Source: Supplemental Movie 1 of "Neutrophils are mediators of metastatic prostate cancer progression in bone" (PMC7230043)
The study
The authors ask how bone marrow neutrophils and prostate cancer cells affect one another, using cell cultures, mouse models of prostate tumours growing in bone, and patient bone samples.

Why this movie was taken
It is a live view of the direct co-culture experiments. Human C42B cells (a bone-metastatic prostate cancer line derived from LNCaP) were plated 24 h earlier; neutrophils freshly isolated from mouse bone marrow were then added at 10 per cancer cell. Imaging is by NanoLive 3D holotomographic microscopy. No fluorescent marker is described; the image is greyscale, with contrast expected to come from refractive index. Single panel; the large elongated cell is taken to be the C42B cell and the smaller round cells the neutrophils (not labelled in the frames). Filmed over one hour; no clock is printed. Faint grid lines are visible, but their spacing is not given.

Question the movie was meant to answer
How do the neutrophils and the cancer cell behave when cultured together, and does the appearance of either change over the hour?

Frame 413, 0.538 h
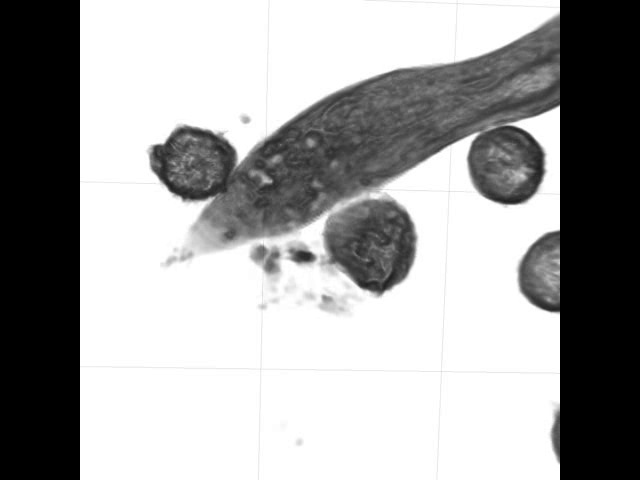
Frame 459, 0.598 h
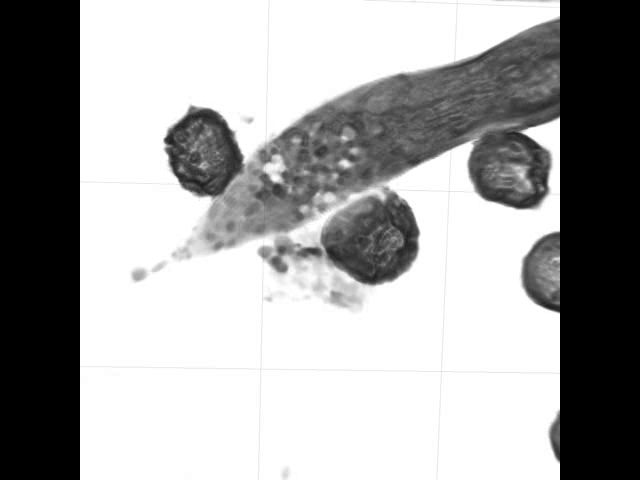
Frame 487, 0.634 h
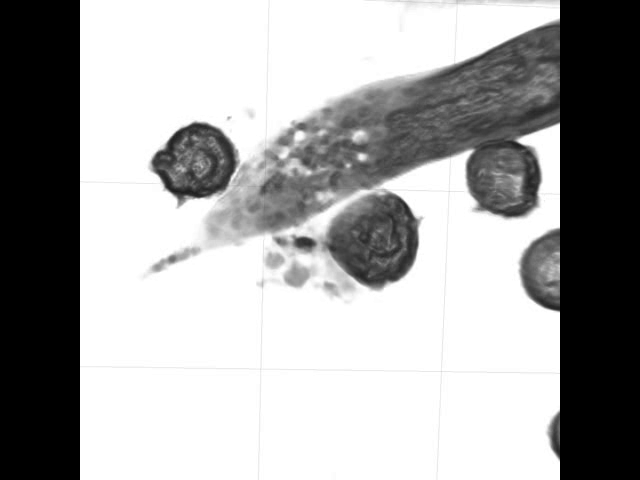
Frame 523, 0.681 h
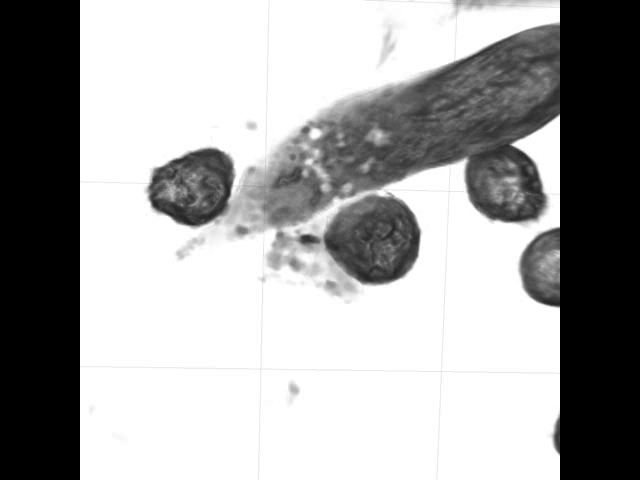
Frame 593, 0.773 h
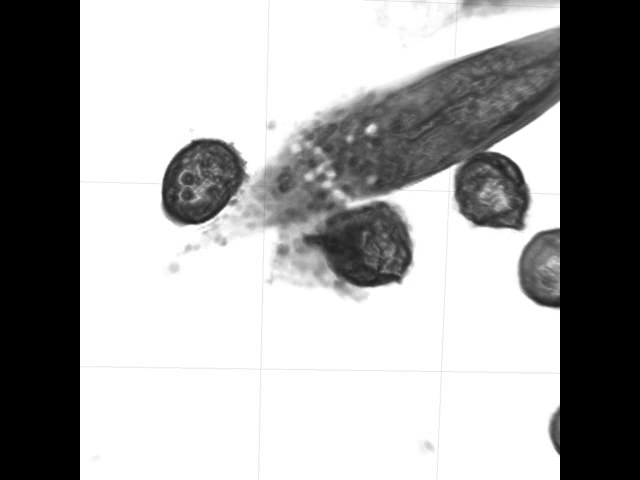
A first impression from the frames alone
Injury-like change stays in one region of a single cancer cell, behind a fairly sharp border. Seen: low-mass vacuoles gather at 0.538 h. By about 0.60-0.68 h, pale cytoplasm with dense round granules replaces the threadlike texture at one end, while the other half stays dense and lengthwise streaked. The border is sharp near 0.63 h, blurs, and shifts again by 0.88 h. Established: global membrane failure would normally be expected to equilibrate small solutes through one cytoplasm quickly. Inference: something holds the state local. Candidates are an aligned cytoskeleton that acts as a poroelastic barrier, a local calcium or oxidant source, or walling-off of a damaged domain. A living cell half injured and half intact for more than 15 min beside intact neutrophils is not explained by the background.

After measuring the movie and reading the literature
One end of a cancer cell turns granular
In the one cancer cell filmed with neutrophils, one end turned pale and grainy within about six minutes while the core of the rest stayed dense, but the cell already had a boundary at about that place and the pale area later ran along one flank.

This rests on one cell in one film, with no film of cancer cells alone. The decisive tests, refractive index against thickness in the 3D stack, a permeability dye and organelle or calcium sensors, cannot be run here.

What is seen is real and, at first, regional. Between 0.50 and 0.60 h the retracting half pales from grey 69 to 124 and gains round dark bodies and vacuoles, nine of each where there were none to two. Along the axis, 11 of 11 bins in that half pale by 42-72 grey levels, and 11 of 11 bins beyond 235 px change by 10 or less. Half-rise times fall within 0.548-0.603 h, so the half changes almost together. One of two tracked neutrophils brightens slightly (84 to 96), the other not at all, so the display is not the cause.

Two measurements go against the first reader. First, the change does not stay put: from 0.82 h a pale fibrous strip opens along the upper flank of the streaked half, pale pixels going from 8% to 94%, while the core beside it stays dense. The border then runs lengthwise. Second, a border was there before anything paled: at 210-220 px from 0.2 to 0.48 h, with the near side darker by about 24 levels. The granular border then appears at 210 px. The cell was already divided. If the threads are mitochondria, which holotomography can resolve but nobody stained here, their damage would look local because they were local, and no internal barrier is needed. A dense core beside a pale sheet also fits a thickness step.

Some results go against my reading too. The earlier texture border lay at 260-280 px, not 210. Material traced back from the border came from inside the old dark zone, though with errors up to 19 px. The alignment index shows no clear loss of threads, being low in that half from the start. A held-back injury thus remains possible, at about one in ten.

One neutrophil overlay the affected end at about 0.2-0.53 h, just before the change. This is timing in one cell; neutrophil cause is untested, as is light or handling damage.

The paper cites the movie for apoptosis but shows a different, rounded, blebbing cell. Fig. 6 and Supplementary Figs 2, 3 and 7 show no holotomography. I found no regional pattern reported in what I read and viewed, or in ten literature searches. What is left as new is the regional time course in one cell: a modest case of label-free injury, with an over-read border.

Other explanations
1. Thickness step or overlapping lamella as the sole cause, about 15% (as a contributor, likely). For: pale sheet running lengthwise beside a dense core, near-equal axial greys at the end, material shifting up the axis. Against: vacuoles and round bodies appear, though thinning might unveil them. Not testable without the stack.
2. A held-back injury state with an internal barrier (the first reader's idea), about 13%. For: 11 of 11 far bins unchanged while 11 of 11 near bins changed; a neutrophil overlay the affected end at about 0.2-0.53 h (kymographs); the border moves over material. Against: earlier border at the same place; flank involved from 0.82 h; sustained pressure gradients in the literature are not solute or organelle barriers.
3. Cell-wide change masked in the core, about 8%. For: tracked points on both sides pale by 20-30 grey at 0.50-0.57 h and the streaked side returns. Against: 11 of 11 fixed far bins do not pale; the tracked rise may be material leaving the dark zone.
4. Rendering artefact alone, under 5%. Global drift excluded by two neutrophils; a local opacity cut-off is not excluded.
Light or handling damage rather than neutrophils: a rival for the cause of any of these, untested.

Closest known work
Nearest: PMC7230043, the source paper (opened): same movie, cells and death claim. Left as new: only the regional time course and lengthwise border in 1 cell.
PMC6922317 (opened): holotomography resolves mitochondrial tubules and Fis1-driven fission; no regional injury in the passages read.
PMC6249643 (opened): Nanolive imaging of virus- and staurosporine-induced change with granularity measured; same instrument family, whole-cell values, no neutrophils.
PMC10417283 (opened): refractive-index imaging of mitochondrial permeability transition in intact cells; no border.
PMC13008352 (opened): cytoplasmic pressure gradients lasting minutes; not organelle damage.
PMC7817837 (opened): calcium and fluidity confined to blebs; bleb-scale.
Abstracts only: PMC8090859 and PMC7895973 (membrane injury and calcium); PMC5815619 (neutrophil trogocytosis of a parasite).

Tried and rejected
Global brightness drift: rejected. Automatic 'left' neutrophil track drifted into the cancer cell; fixed 'farN' disc had a neutrophil move through it: both discarded. Grid-line transparency test failed its own control (dip 0 in open background). Simple edge finder: missed at frame 475 and unstable after 523, replaced by a two-level fit; its grey border is unreliable after 0.82 h (R2 0.20-0.33). Optical-flow back-tracking: closure error 2-19 px, weak evidence. Axis-alignment index as a measure of thread loss: no clear change in the near half.

